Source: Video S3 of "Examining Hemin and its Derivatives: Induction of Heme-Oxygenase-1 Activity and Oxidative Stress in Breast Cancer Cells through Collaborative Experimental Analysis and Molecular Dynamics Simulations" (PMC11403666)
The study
The authors treat MDA-MB-231 human triple-negative breast cancer cells with hemin (an iron(III)-porphyrin complex), a hemin-tyrosine conjugate or a hemin-styrene conjugate, and test how each affects cell behaviour, including migration.

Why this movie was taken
It is one of a set of gap ("scratch") assays comparing untreated cells with each compound at 4 and 8 µM. Cells were grown around a silicone insert, which was removed after 24 h to leave a cell-free strip. Here the cells are in serum-free medium with 8 µM hemin. It is a single greyscale panel with no fluorescent marker described for this assay; the dark vertical band is the gap, with cells on both sides. Images were taken hourly on an IncuCyte system; the printed clock runs from 0 h to 23 h. Scale bar 800 µm; field 2.75 x 2.44 mm.

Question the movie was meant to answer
How, if at all, do the gap and the cells along its edges change over about a day with 8 µM hemin?

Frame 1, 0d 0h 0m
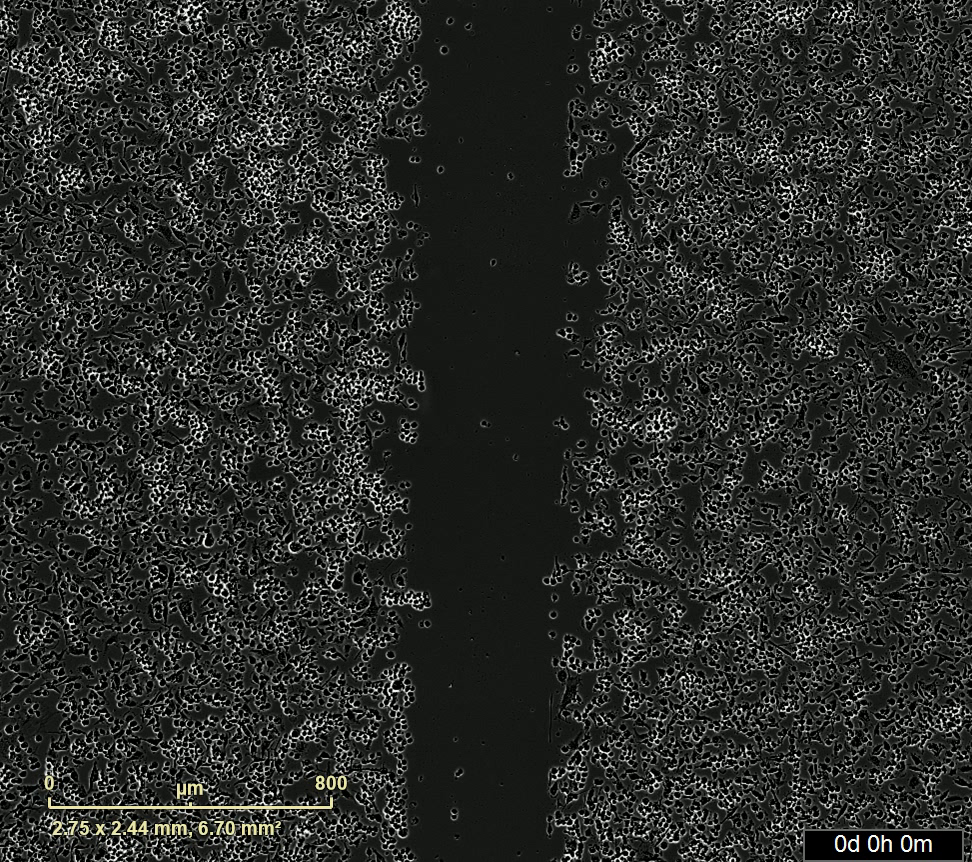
MDA-MB-231 cells are mesenchymal-like breast cancer cells with little E-cadherin, so they normally invade a gap as loosely connected, spindle-shaped individuals rather than as a cohesive sheet. Each cell pushes out an actin-driven protrusion, grips the substrate through integrins and contracts its rear with myosin. Lifting out the insert gives the edge cells free space without the tearing of a true scratch, and serum-free medium limits proliferation, so closure should mainly report motility. The experiment asks whether 8 µM hemin alters that. Hemin can enter cells, supply redox-active iron and induce heme oxygenase-1; in other work it also promotes degradation of BACH1, a transcription factor that supports metastasis. It could therefore slow migration specifically, or simply injure cells.

At time zero the gap is open, roughly 400–500 µm wide, and holds only a few scattered round cells or fragments. Both borders are ragged, and few edge cells have elongated into it. The flanking populations are dense but not a continuous monolayer: many cells are round, phase-bright and clumped, with spread or spindle-shaped cells and bare patches between them. This rounding implies weak spreading, probably from crowding, incomplete attachment or handling stress; one frame cannot assign it to hemin.

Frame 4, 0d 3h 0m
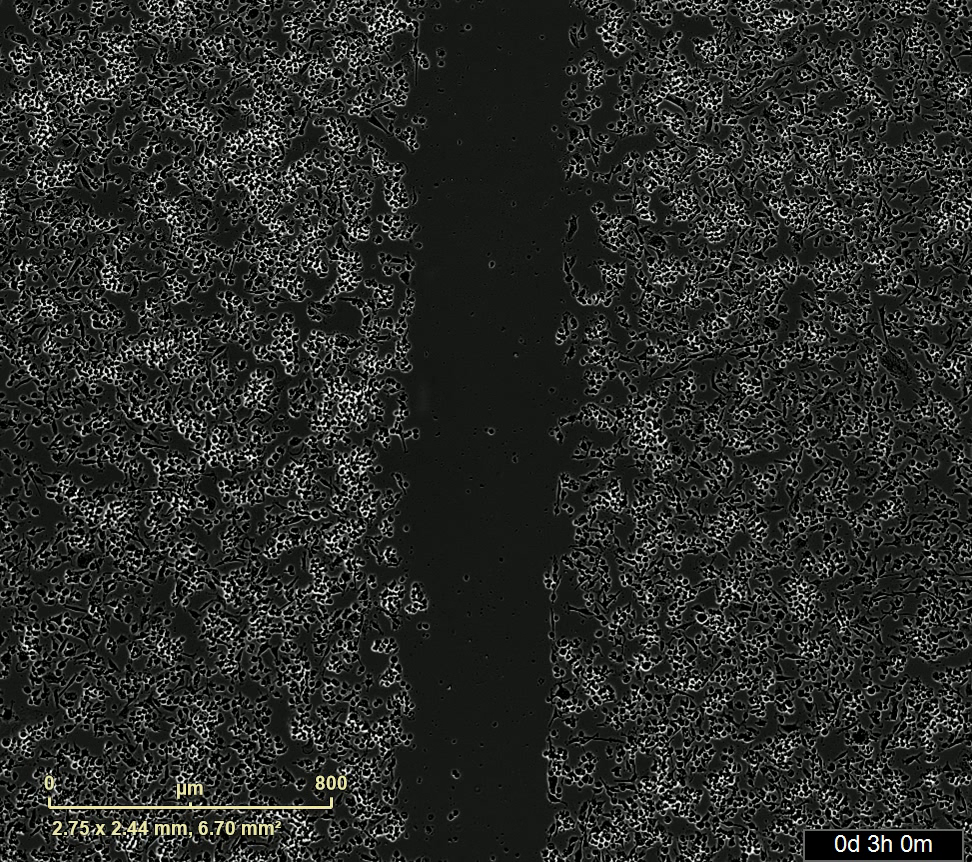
The cells are moving, but over these three hours that movement rearranges the flanks instead of closing the gap. Both borders stay within about a cell diameter or two of where they began. On the upper right, cells shift into indentations in the border, and several elongated edge cells lie along it rather than pointing across. Behind the edge, neighbours regroup from hour to hour: round cells gather into clumps while bare patches open, shift and fill between them. Actomyosin contractility is therefore probably working, but in many cells cell–cell contact and contraction seem to outweigh spreading on the substrate.

The persistent rounding makes brief handling stress a less complete explanation, though crowding remains possible. Serum-free medium removes growth-factor cues and adhesion proteins such as vitronectin. It also lacks the albumin and hemopexin that normally bind hemin, so cells may take up more of it. Without the untreated control, the slow start cannot be credited to hemin; there is no obvious mass detachment.

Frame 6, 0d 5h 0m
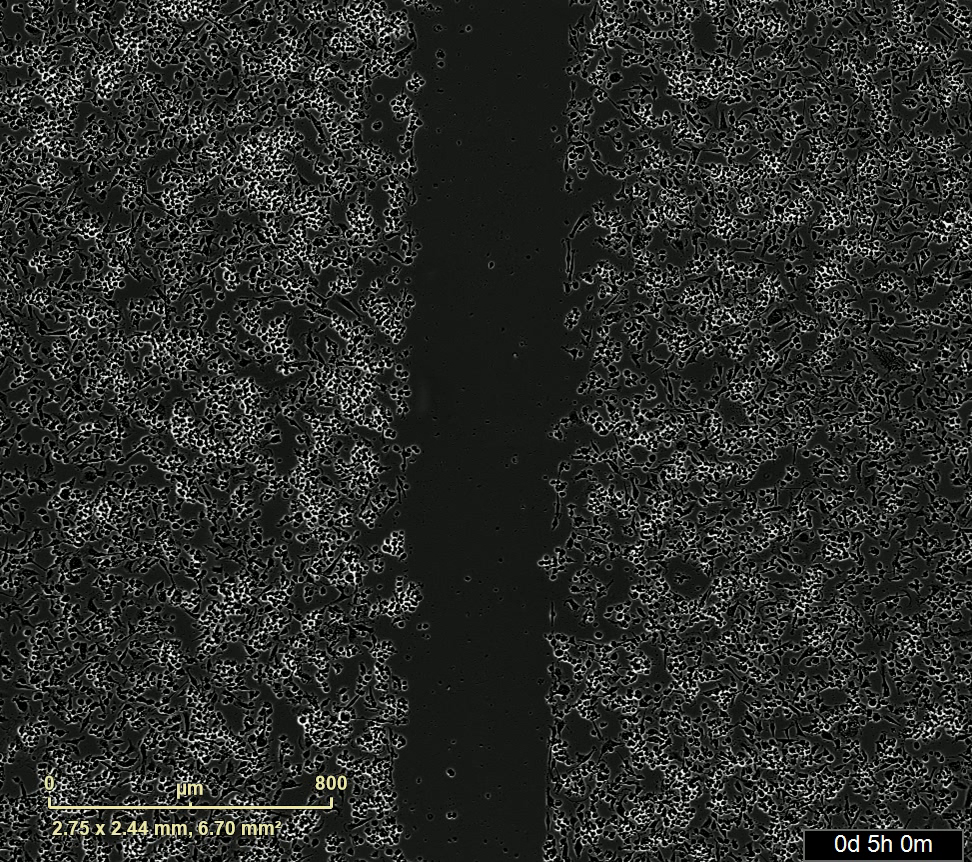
The cells still don't invade. Between 3 and 5 h the gap keeps its width of about 400–450 µm, while the flanking cells regroup substantially. On the left, round cells pack into broad, compact islands, with elongated cells in the clearings between them. This regrouping suggests that motility is not simply lost, although loosely attached round cells could also drift or be carried by neighbours; what is missing is net movement into free space.

The edge cells offer a clue. Along the right border several thin cells lie parallel to the gap, even where bare substrate has opened behind them, and only small groups protrude slightly past it. Such alignment suggests that the insert's footprint acts as an adhesive boundary: its covered surface probably received less serum protein and cell-deposited matrix, giving integrins little to grip. Weak polarisation without serum, or a hemin effect on adhesion, could look the same. The few round bodies within the gap hardly move or spread, which fits poor adhesion but also dead cells.

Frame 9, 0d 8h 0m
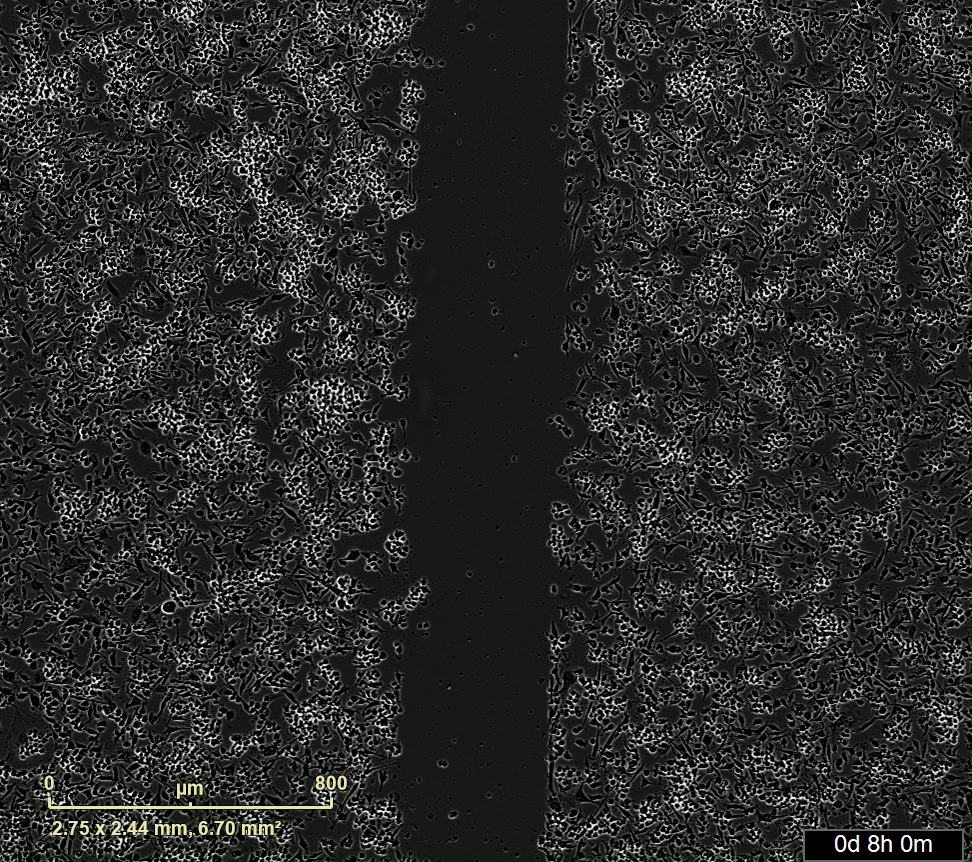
The flanking cells seem to be regaining adhesion and polarity, but this still doesn't carry the borders forward. Between 5 and 8 h, more spindle-shaped cells appear among the round clumps on the left, especially by 7–8 h, and several clumps become narrower or break up. Hemin therefore has not generally blocked spreading, and the elongated cells are good evidence of active cytoskeletal work; these cells may be laying down their own fibronectin to grip.

The gap stays about 400–450 µm wide. A few cells protrude from the left border, while thin cells on the upper right still run along the edge, which continues to fit an adhesive boundary or weak outward polarisation. The round bodies within the gap remain largely in place and unspread.

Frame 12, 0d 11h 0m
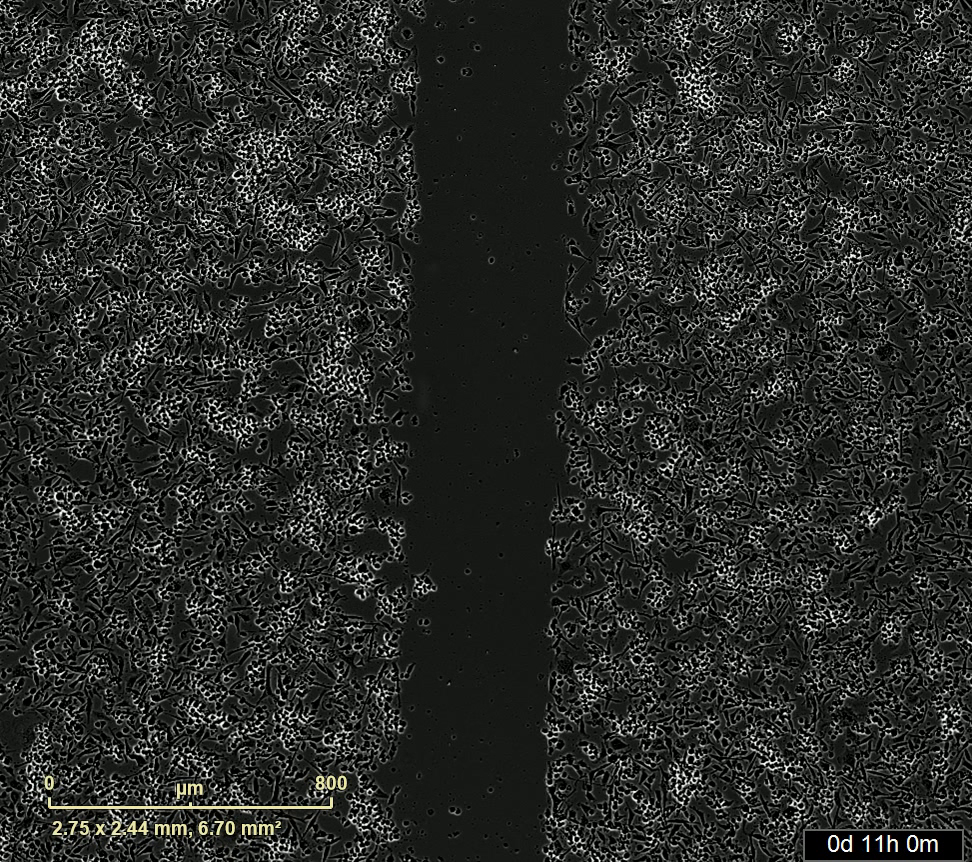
The flanking cells keep spreading and elongating, but they use the space inside their own populations and not the gap. From 8 to 11 h, spindle-shaped cells multiply on the left, where many bare patches shrink and some round islands thin out, although large clumps persist or re-form. This strengthens the view that cytoskeletal work and adhesion continue in 8 µM hemin; the change is probably respreading, since proliferation should be slow without serum.

The gap still measures about 400–450 µm. Left-edge cells fill several indentations yet stop near the original line, and on the upper right an arc of elongated cells lies along the border with bare substrate behind it. Both fit a poorly adhesive footprint, although weak outward polarisation could do the same. A small clump on the lower left still protrudes without advancing.

A few extra round cells appear in the upper gap, unspread and scattered; they have probably come loose and drifted there, so I wouldn't count them as migrants.

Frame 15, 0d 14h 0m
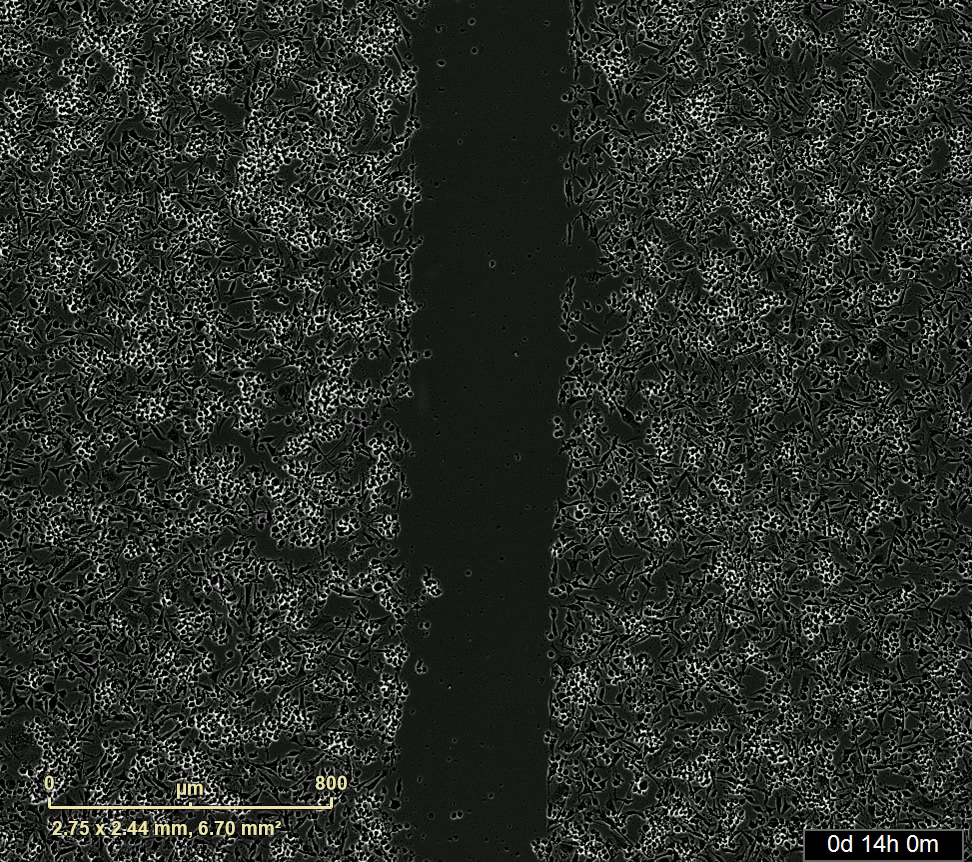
The flanking cells go on filling the space inside their own populations. From 11 to 14 h bare substrate within both flanks stays near 2–3% of the area and touches its lowest value of the movie so far, against about 7% at 3–5 h. Spindle-shaped cells persist throughout, so adhesion and cytoskeletal work are still active in 8 µM hemin. The flanks are not an even sheet, though: large round islands on the left remain, and pockets open locally inside and beside them, which suggests that cell–cell clustering still competes with substrate adhesion. Partial injury by hemin is not excluded.

The borders as a whole gain almost no ground, and the gap averages about 400 µm. Thin cells on the upper right now form a broken file along the edge, with a bare pocket behind them, further supporting a guiding adhesive boundary.

Two small groups on the left behave differently. The lower-left clump pulls clear of the cells behind it and edges about 20 µm outward, with a front cell holding out a forked protrusion from 13 h; smaller cells trail between it and the border. Farther up, one rounded cell comes to lie about 50 µm beyond the border. It could be migrating or merely loosened. Several round bodies mid-gap hold position and remain unspread, probably stuck dead cells or fragments.

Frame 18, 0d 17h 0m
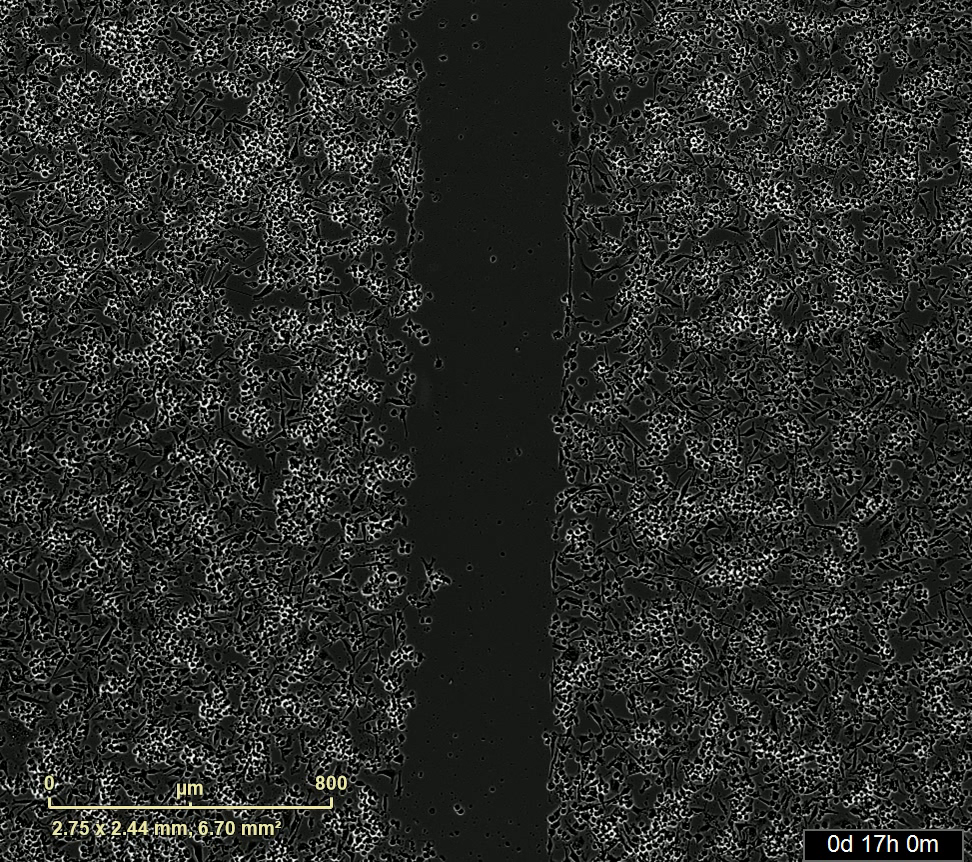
Most edge cells now trace the boundary instead of crossing it. On the upper right, the broken file seen at 14 h becomes a thin, nearly continuous chain by 17 h. It spans the mouth of the former indentation and leaves bare pockets behind it. Because these cells moved or stretched along a straight line while free substrate lay on both sides, this is the best evidence yet for contact guidance by the insert's footprint. Elongated cells also line part of the upper left border.

A few cells on the left do cross. The rounded cell that left the mid-left border by 14 h is about 75 µm out at 17 h, having sent a thin process back toward the border at 16 h, and three more rounded cells have come away behind it. The lower-left clump creeps perhaps 10–15 µm farther; its forked front cell lengthens and spread cells form a loose trail back toward the border. Protrusions and trailing processes suggest that at least some of these cells grip the footprint, so it is poorly adhesive and not strictly non-adhesive.

The gap still averages about 380–400 µm. Behind the borders, round islands and spindle cells coexist, and a clearing that opened on the left by 15 h persists. Local motility therefore continues in 8 µM hemin without a general advance, and hemin's own contribution remains unresolved.

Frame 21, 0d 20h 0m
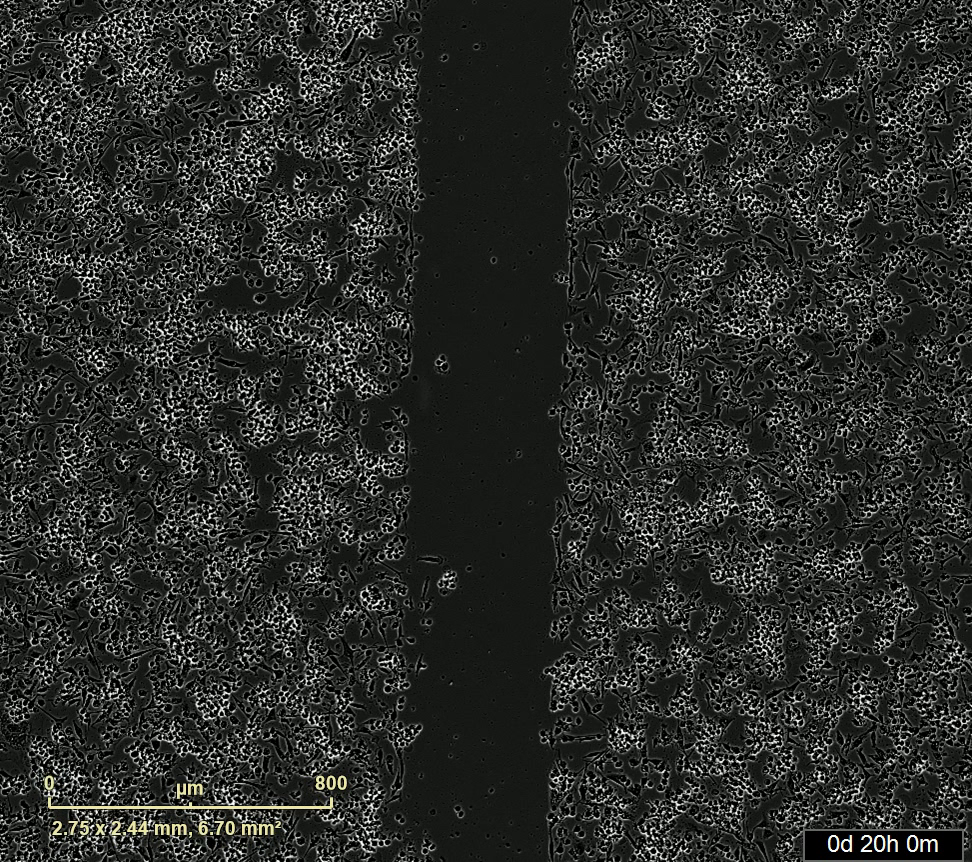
A handful of cells have now settled beyond the left border. At mid-left, the lone cell stretches back toward the three that followed it at 18 h, and by 20 h they have joined into a compact cluster about 75 µm out on otherwise bare substrate. Meeting and regrouping in this way looks like active movement, although drift could help bring rounded cells together.

The lower-left clump rounds up from its forked shape and lies roughly 25 µm farther out than at 17 h, most of that gained in the last hour. The cells beside it separate: one spindle lies behind it, and another elongated cell stretches straight across the border's direction into the gap. Those cells probably came from the earlier forked group, although hourly images can't prove it. Their spreading on the footprint means that surface can support adhesion, at least locally, so I would now call the boundary a bias rather than a barrier. The rounded clump itself may be pulled or drifting.

Elsewhere the gap averages about 385–400 µm. Thin cells line more of the upper left border, which straightens as round cells that had projected there disappear from the edge. On the upper right, the chain still runs straight for about 400 µm, though its lower end has opened and cells occupy more of the pocket behind it.

In both flanks bare patches grow again, from about 3% to 5% of the area, and on the left compact round islands become more prominent. This could be renewed clustering or late hemin or serum-starvation stress; the frames cannot separate them.

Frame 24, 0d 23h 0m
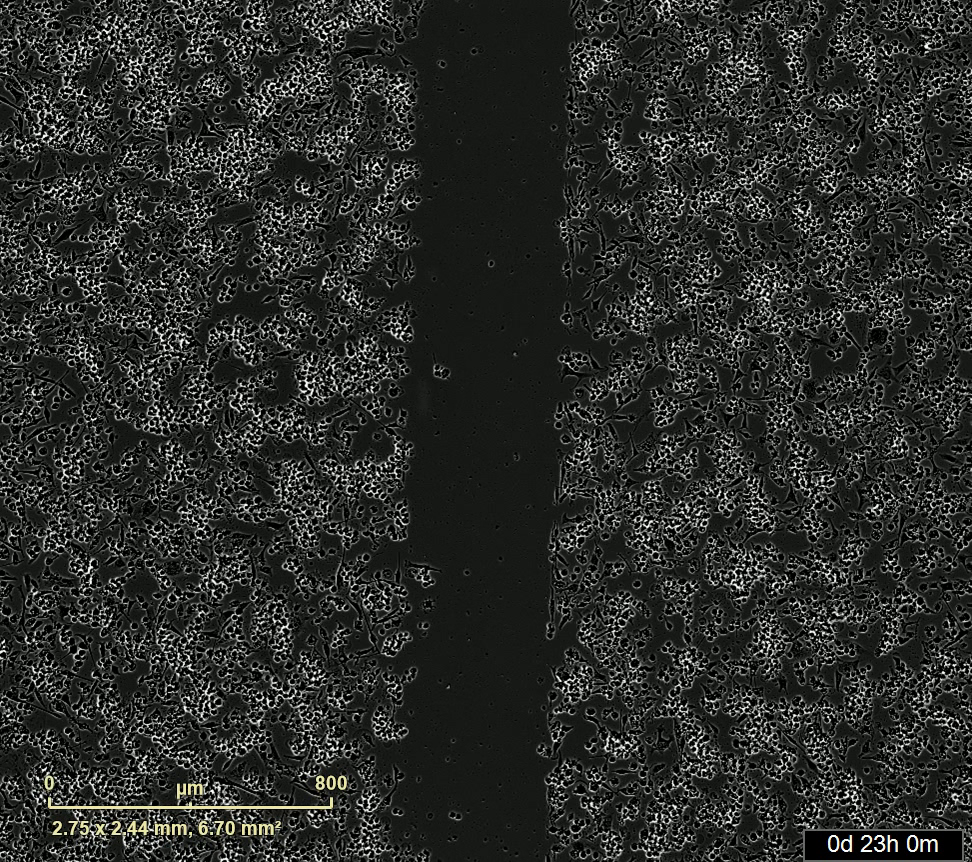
The edge cells end the day without a general advance, but the small forays end differently. At mid-left, the compact cluster stays about 75 µm beyond the border from 20 to 23 h and holds out one thin protrusion, so a few cells have left and not come back. At lower left, the clump returns some 50 µm toward the border between 20 and 22 h and ends up against the elongated cell there; the spindle that lay behind it is no longer distinct, and the cell below becomes rounder. Protrusions or cell–cell links probably retracted under actomyosin tension, though a loosely attached clump could also drift. Its outward creep was therefore reversible.

The gap averages about 395 µm. The upper-right chain holds until 22 h and then comes apart into short pieces, while thin cells still trace the lower right border, so boundary guidance persists but shifts between cells.

Bare patches in both flanks keep widening, to about 6% of the area, while spindle and broadly spread cells persist among the round islands. The cells are therefore clustering more without losing the ability to elongate. With 8 µM hemin, local shape change and rare departures continue without closure. Whether hemin, serum withdrawal or the insert's footprint limits invasion cannot be read from this well alone.

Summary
MDA-MB-231 cells migrate by actin-driven protrusion, integrin grip and myosin contraction, normally as loosely connected individuals. Lifting out the insert gave them free space, while serum-free medium removed growth factors and adhesion proteins. Here, in 8 µM hemin, they reorganised with very little invasion. At 0 h, dense, partly rounded populations flanked a gap roughly 425 µm wide. By 3–5 h, round cells had regrouped into islands, and bare clearings covered about 7% of the flanks. Spindle-shaped cells then became more common and the clearings shrank to 2–3% by 11–14 h, so adhesion and cytoskeletal work continued. By 17 h, elongated cells formed a thin chain along the upper right border, with bare substrate behind them; it lasted until about 22 h. From about 18 h the clearings widened again, to about 6% at 23 h, although spindle cells persisted. Two small groups left the left border: a lower-left clump crept some 55–60 µm outward between 11 and 20 h and went most of the way back by 22 h, while four or so mid-left cells gathered about 75 µm out and stayed. The gap averaged 380–390 µm at 17–20 h and about 395 µm at 23 h.

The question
The gap narrows only slightly, by about 8% over 23 h, and much of that is the filling of indentations in the right border during the first hours. The edge cells do change: they fill indentations, elongate along the border and, in two places on the left, send small groups into the gap, one of which remains there. In the paper's untreated movie the gap narrows by roughly a quarter, from about 375–385 to 280 µm, almost entirely because the left border advances over the first 14 h; with 4 µM hemin it narrows from about 540 to 450 µm. Closure is therefore weakest here, which fits an inhibitory effect. It is not proof: each condition is one well with a different starting width and flank density, and even untreated cells stop far short of closure. The paper also reports that 8 µM hemin, unlike 4 µM, did not reduce transwell migration, probably because hemin aggregates; aggregation in aqueous solution is described elsewhere too (PMC11935252). Replicates are needed before the difference is credited to hemin.

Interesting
1. Edge cells align along the border, most clearly on the upper right from 17 to 22 h. Untreated cells also line up along straight borders, so this is probably not caused by hemin. The footprint may carry less adhesive matrix and guide them. I am confident of the alignment, moderately so of the cause. Staining fibronectin and vitronectin across the border, or coating the gap before treatment, would test it.

2. The flanks fill in until 13–14 h and then open up again. The 4 µM well shows the same course, whereas the untreated flanks become patchier in the first 8 h and stay so. This might reflect a hemin effect on spreading followed by weakening adhesion or stress, or just different starting densities. My confidence is high for the pattern and low for the mechanism. Segmenting cell area in replicate wells, with viability dyes and Rho-kinase inhibition, could separate these.

3. The two small groups had opposite fates. The lower-left clump returned, perhaps pulled by cell–cell links or retracting protrusions, while the mid-left cells left one by one, regrouped on the footprint and stayed. Some cells can therefore live on that surface without advancing farther. Confidence is high that this happened and low for why, since drift could contribute. Imaging every few minutes with labelled actin and nuclei, plus myosin inhibition, would distinguish them.

